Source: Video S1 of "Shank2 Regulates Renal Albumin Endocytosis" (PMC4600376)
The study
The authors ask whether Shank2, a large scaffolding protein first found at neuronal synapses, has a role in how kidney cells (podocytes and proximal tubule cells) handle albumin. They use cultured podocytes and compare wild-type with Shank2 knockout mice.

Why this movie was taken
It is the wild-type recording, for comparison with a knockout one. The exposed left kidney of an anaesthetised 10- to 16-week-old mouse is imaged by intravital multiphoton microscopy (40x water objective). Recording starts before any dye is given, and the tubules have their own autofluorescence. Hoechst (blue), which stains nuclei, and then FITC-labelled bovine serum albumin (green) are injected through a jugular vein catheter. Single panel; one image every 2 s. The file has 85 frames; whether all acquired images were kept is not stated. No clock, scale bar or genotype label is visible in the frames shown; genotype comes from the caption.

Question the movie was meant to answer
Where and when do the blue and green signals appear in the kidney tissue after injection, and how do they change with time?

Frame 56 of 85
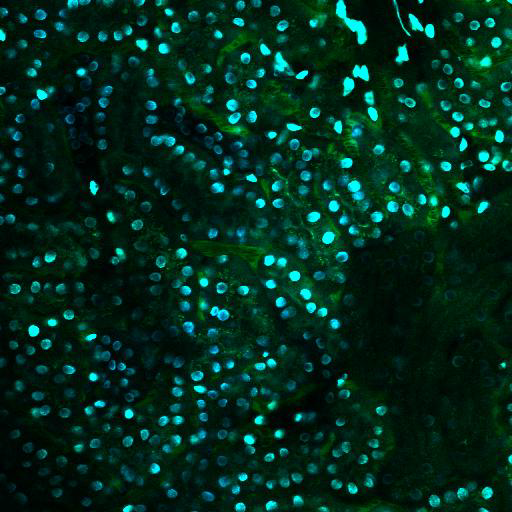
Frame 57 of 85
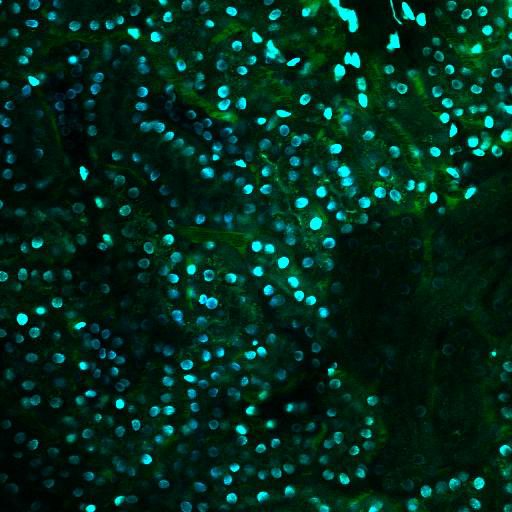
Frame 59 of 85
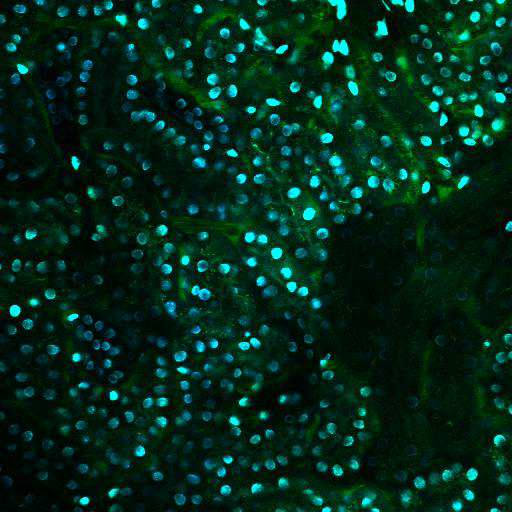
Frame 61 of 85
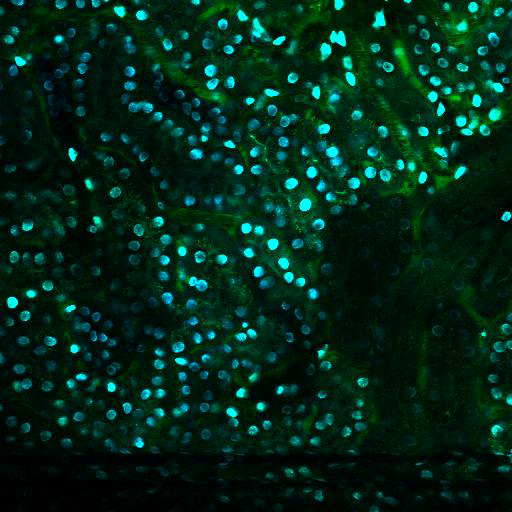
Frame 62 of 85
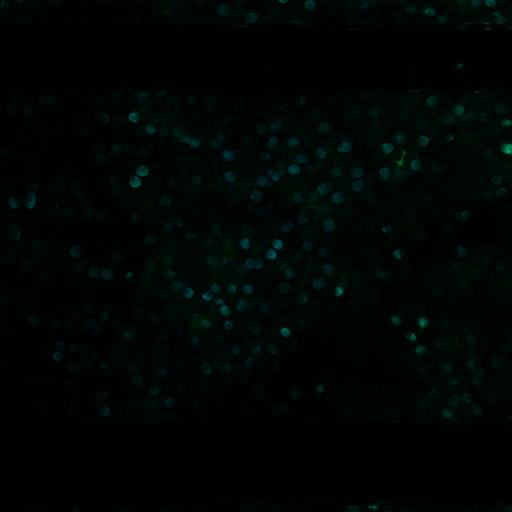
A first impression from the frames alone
Vessels in the poorly stained region carry albumin but lack the saturated perivascular nuclei found elsewhere. Seen: from frame 56, and clearly at frames 67-78, a branch and other vessels in this region contain FITC-albumin, yet few or no saturated nuclei lie along them. Tubule nuclei there are dim rings. Just across the border, vessels are flanked by saturated angular nuclei. Inference: endothelium meets blood first, so weak staining of both perivascular and tubule nuclei is harder to explain by efflux from tubule cells alone. It fits a territory that was barely perfused during the Hoechst pulse and reperfused by the time albumin arrived. The rings show no obvious gain over frames 67-76, which would fit Hoechst having largely left the blood. Efflux by endothelium, few endothelial nuclei in this plane, or optical loss remain possible. This would be a local on/off perfusion event recorded by two sequential tracers.

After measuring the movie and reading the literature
A kidney patch got albumin but little Hoechst
In one sharply outlined patch of one living mouse kidney, blood vessels filled with green albumin about as brightly as their neighbours, yet the cell nuclei beside them, like the tubules around them, had taken up only a small fraction of the blue nuclear dye injected earlier.

What is missing comes first: nobody measured flow in this patch while Hoechst was in the blood, and no vessel was seen to open. What can be tested is the record left in nuclei. Endothelium meets blood first, so if only the tubules had refused the dye, nuclei beside vessels should still be bright.

They are not. In frames 68-73, 0 of 21 nuclei beside albumin-filled vessels in the patch core reach 100 grey levels, against 50 of 76 outside, while the vessels carry equal albumin signal (58 and 52). The inside result holds for every bleed-through factor and radius tried (0 of 9 to 0 of 24); the outside contrast shrinks to 6 of 17 under the strictest choice. Relaxing the core limit admits up to 2 bright nuclei, and frames 84-85 give 2 of 11. Nuclei were grouped by distance, not identified as endothelial. Those on the vessels are present, only dim.

The same script finds the opposite case elsewhere. In a dim corner of Video S3, 17 of 34 vessel-side nuclei are bright and 0 of 58 others are. Dim tubule nuclei are therefore ordinary; dim vessel-side nuclei within a sharp edge were found only in this patch, although S2 and the dim pockets of S4 were not tested this way.

Equal albumin argues against light loss, and joint dimness argues against a tubule pump. Reduced delivery of Hoechst by blood is the best explanation, at about 65%. Closed-then-reopened is only one form of it, at 22%. Faint rings had formed before albumin. Inside and outside nuclei then rose together through motion and focus changes, with no clear selective gain. Two of three inside vessels filled one or two frames after outside ones, the third later, during a field jump. Flicker gave no evidence of moving blood. The later plateau fits dye having left the blood only if minutes had passed: the half-life is 110 s, frames 15 to 50 span 70 s at the stated rate, and the Methods' 20 min does not match 85 frames. Steady low flow is at least as likely.

The cause is untested: dish pressure, repositioning, and Hoechst's own vascular effect (known in tumours) all remain.

The paper does not report the patch, and Figure 5 does not show it. The nearest opened work is the sequential-dye assay in tumours. What is new is one live example in one non-tumour kidney. A plasma marker given before Hoechst, with a z-stack, would decide it.

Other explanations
1. Reduced uptake or efflux in endothelium and tubule cells together (about 12%). For: fits equal FITC. Against: two cell types would have to change at one edge across several tubules. Missing test: transporter and endothelial markers.

2. Optical loss, depth or fold (about 7%). For: blue is lost more readily than green. Against: equal FITC brightness; edge persists through focus changes. Missing test: z-stack.

3. Vessel in plane, its nuclei out of plane (about 5%). For: only 9-24 core nuclei lie near vessels, and they were not typed. Against: elongate nuclei on vessels are seen and dim. Missing test: z-stack.

4. Different tubule type or bleached field (about 5%). Against: irregular, tubule-following edge; vessel-side nuclei dim too. Missing test: segment markers.

5. Unknown (about 6%).

Steady low flow and closed-then-reopened are the two forms of the main explanation (35% and 22%). Saturation compresses the outside values, so it hides rather than creates the difference.

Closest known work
Nearest: PMC2033749 (opened in passages). Hoechst then DiOC7(3); vessels stained only by the second dye are read as closed during Hoechst and open later. Same logic. Differs: tumours, fixed endpoint, needs at least 5 min closure; it found no transient perfusion. What is left as new: the mismatch seen live, as a sharp multi-tubule patch in non-tumour kidney.

PMC1971547 (opened in passages): Hoechst 15 mg/kg transiently lowers tumour flow and blood pressure; stain intervals should exceed 5 min; 5 mg/kg not significantly vasoactive in back tumours.

PMC1977212 (opened in passages): blood half-life 110 s; staining used to estimate regional perfusion.

PMC2246513 (opened in passages): half-time 2 min; includes tumours clamped at injection and later reperfused; that result was not read in full.

PMC12128961 (opened in passages): peritubular perfusion defects and delayed peak after cisplatin; same vessels, but injury.

PMC9113743 (opened in passages): synchronized flow clusters on rat kidney surface; not dye exclusion.

PMC10164931 (opened in passages): kidney imaging methods; the passages returned do not address this.

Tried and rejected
- Selective Hoechst gain at albumin arrival: inside and outside nuclei rise together with motion and focus change; ratio 0.10-0.16. Goes against an observed reopening.
- Edge-to-centre diffusion: rise only within 10-20 px of the border.
- FITC flicker as a sign of moving blood: no consistent excess over brightness-matched pixels. So FITC shows that plasma reached the vessels, not that it was flowing.
- Near/far brightness inside the patch as proof of vascular delivery: depends on threshold and radius; not used.
- My earlier statement that S3 shows the opposite case had rested on sight only; it is now measured.
- One vessel ROI had no usable pixels.
- Faster FITC fall inside at frames 77-85: focus drifts at the same time; not used.
- Pre-dye autofluorescence of the patch: off-field.

